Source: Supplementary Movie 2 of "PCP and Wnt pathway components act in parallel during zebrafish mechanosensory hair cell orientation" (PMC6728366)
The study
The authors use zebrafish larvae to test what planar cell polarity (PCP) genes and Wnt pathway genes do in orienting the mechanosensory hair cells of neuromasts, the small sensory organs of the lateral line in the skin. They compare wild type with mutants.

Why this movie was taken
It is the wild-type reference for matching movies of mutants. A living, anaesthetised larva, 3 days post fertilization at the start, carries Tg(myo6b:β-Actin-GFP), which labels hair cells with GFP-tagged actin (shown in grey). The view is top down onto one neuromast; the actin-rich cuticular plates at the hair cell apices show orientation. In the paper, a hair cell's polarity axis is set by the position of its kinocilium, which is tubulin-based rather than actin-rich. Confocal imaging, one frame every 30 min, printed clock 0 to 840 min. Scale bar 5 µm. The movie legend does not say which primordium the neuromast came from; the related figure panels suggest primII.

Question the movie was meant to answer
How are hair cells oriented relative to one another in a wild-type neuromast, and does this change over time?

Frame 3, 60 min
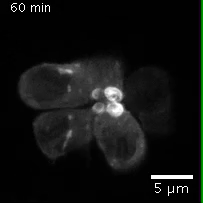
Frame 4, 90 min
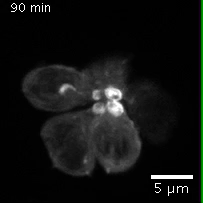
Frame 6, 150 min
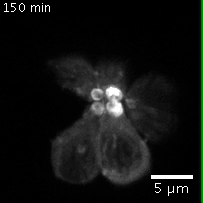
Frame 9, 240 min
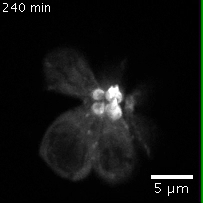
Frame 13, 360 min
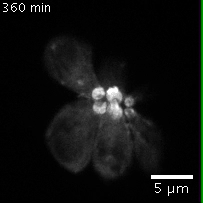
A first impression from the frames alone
Two upper cells skew their gaps the same way along the row, although their bodies lean opposite ways. Seen: the upper young cell's gap starts skewed toward the mature pair, and the third pair's upper gap is skewed toward the outer flank, which is the same direction along the row. The upper young body leans away from that direction, while the third pair's upper body leans toward it. A gap created by each cell's own lean should therefore have skewed in opposite directions, so own-cell tilt is a weak common explanation. Inference: a row-wide directional cue, or a true polarity axis oblique to the line joining partners, may act before final alignment. Whole-organ tilt remains possible, and only two cells show the effect.

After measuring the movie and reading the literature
Two young hair cells skew the same way
In one wild-type fish sense organ, the actin gaps of two young upper hair cells (2 of 2) sit off to the same side for hours although their cell bodies lean opposite ways, but their lower partners give mixed results, so chance, lean, a tilted axis or a shared cue cannot be told apart.

What could not be tested comes first: there is one wild-type neuromast, no basal-body label, no z-stack, and no second wild-type movie with this label. The cause of the skew therefore stays open.

Hair cells in a neuromast arise as facing pairs. The actin plate of each has a dark gap, used here as a proxy for the kinocilium site. The first reader saw two young upper cells with gaps skewed to the same side while their bodies lean opposite ways.

The pixels bear this out for 2 of 2 young upper cells. With right as 0 and straight down, towards the partner, as -90 degrees, the upper young gap averages -49 in frames 6-13 (right in 8 of 8 frames; raw -62, 7 of 8), then about -90 from frame 16. The third-pair upper gap averages -64 in frames 17-29 (13 of 13) and is still skewed at the end. An earlier dipole measure gave less skew for the young cell in frames 11-14, -83 to -100. Bodies, read by eye, lie at about 135 and 45 degrees.

The reader's argument against lean is only half right. A gap opposite its own body is what the upper young cell shows in frames 6-13, and by eye 3 of 4 young cells fit. The third upper cell does not, nor does the young cell after it realigns without a large body move. Lean alone cannot explain both upper skews.

The lower cells are mixed. The third lower gap ends left of vertical in 4 of 5 frames and the mature lower gap is left in 6 of 7, though that plate is partly saturated. That argues against a row-wide push or tilt and suits an oblique axis shared by partners. But the lower young gap is right of vertical in 11 of 12 early frames after correction, and mixed without it, which goes the other way. I favour ordinary scatter with a chance sign match, at about even odds, over any single cause.

The source paper holds part of this. It says wild-type polarity is 'even refined', and Fig 4d draws the first pair at t=0 as oblique, antiparallel arrows that straighten later, with the upper young dot to the lower right. Fig 1k shows the wild-type spread. Signed skews and comparison with body lean were not found, but supplementary figures were not readable here. In mouse utricle, centrioles move about before settling.

The two mutant movies offer no row to measure against. The same-side skew is real in this organ but small in number, and its meaning is unsettled.

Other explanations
1. Shared oblique axis, partners antiparallel but rotated from the partner line (about 18%). FOR: third pair late (-64 and 103); mature pair early; Fig 4d and 4a draw oblique antiparallel arrows. So 2 of 3 pairs. AGAINST: the first young pair (lower cell straight raw, or right corrected 11 of 12 frames).
2. Own-cell lean, with the third upper cell as an exception (about 15%). Predicts a gap opposite the body. Fits 3 of 4 young cells by eye: upper young (predicted about -45, seen -49, frames 6-13), lower young early (about 51, seen corrected 54 in frames 3-5 and 74 in frames 9-14), third lower late (about 115, seen 103). AGAINST: third upper (about -135, seen -64), and upper young after frame 16. It therefore cannot be the sole cause of both upper skews. The first reader was wrong to count the young cell as evidence against lean.
3. Row-wide cue (about 7%). FOR: both upper cells, and the lower young cell if corrected values are trusted. AGAINST: third lower ends left (4 of 5), mature lower left (6 of 7).
4. Whole-organ tilt (about 5%). Same counts for and against; no z-stack. The mature upper cell's actin streak leans right in frames 15-22, but the third skew outlasts it.
5. Light from the bright mature plate (about 5%). Would push the two upper gaps opposite ways; skew survives plane correction.

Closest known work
Nearest opened: PMC6728366 (source): same movie; Fig 4d draws the oblique first pair straightening, and the upper young dot to the lower right. Left as new: the same-side skew of the young and third upper gaps set against opposite body leans, in 1 neuromast.
PMC7535933 Tona & Wu 2020 (opened by search words): mouse utricle; daughter centriole moves around the mother before both go to the periphery. Same: position unsettled before final polarity. Differs: mouse, centriole label, no partner line.
PMC7806267 Ohta 2020 (opened by search words): same myo6b:actb1-GFP label; immature cells before evident orientation; about 8 h from first GFP to polarised bundles. No oblique angles in the passages read.
PMC5388538 Jiang 2017 (opened by search words): kinocilium starts central and moves to the periphery.
PMC8129141 (opened by search words): off-centre fonticulus and basal body read as orientation, in mouse, supporting the gap as proxy.
PMC13245905 (NOT opened; abstract opening only): misoriented mouse auditory cells largely correct over time in PCP mutants.

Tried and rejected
- Dipole and radial-edge fit: fitted centres wandered, worst in the lower young cell; replaced by a disc fit. Its weaker young-cell skew is reported above.
- Mature pair after frame 7: too saturated, not measured.
- Mutant movies as controls: signed skew undefined without a row.
- Row-wide cue: down-weighted, not excluded, since the lower young cell's sign depends on correction.
- Body segmentation not done; body axes by eye.

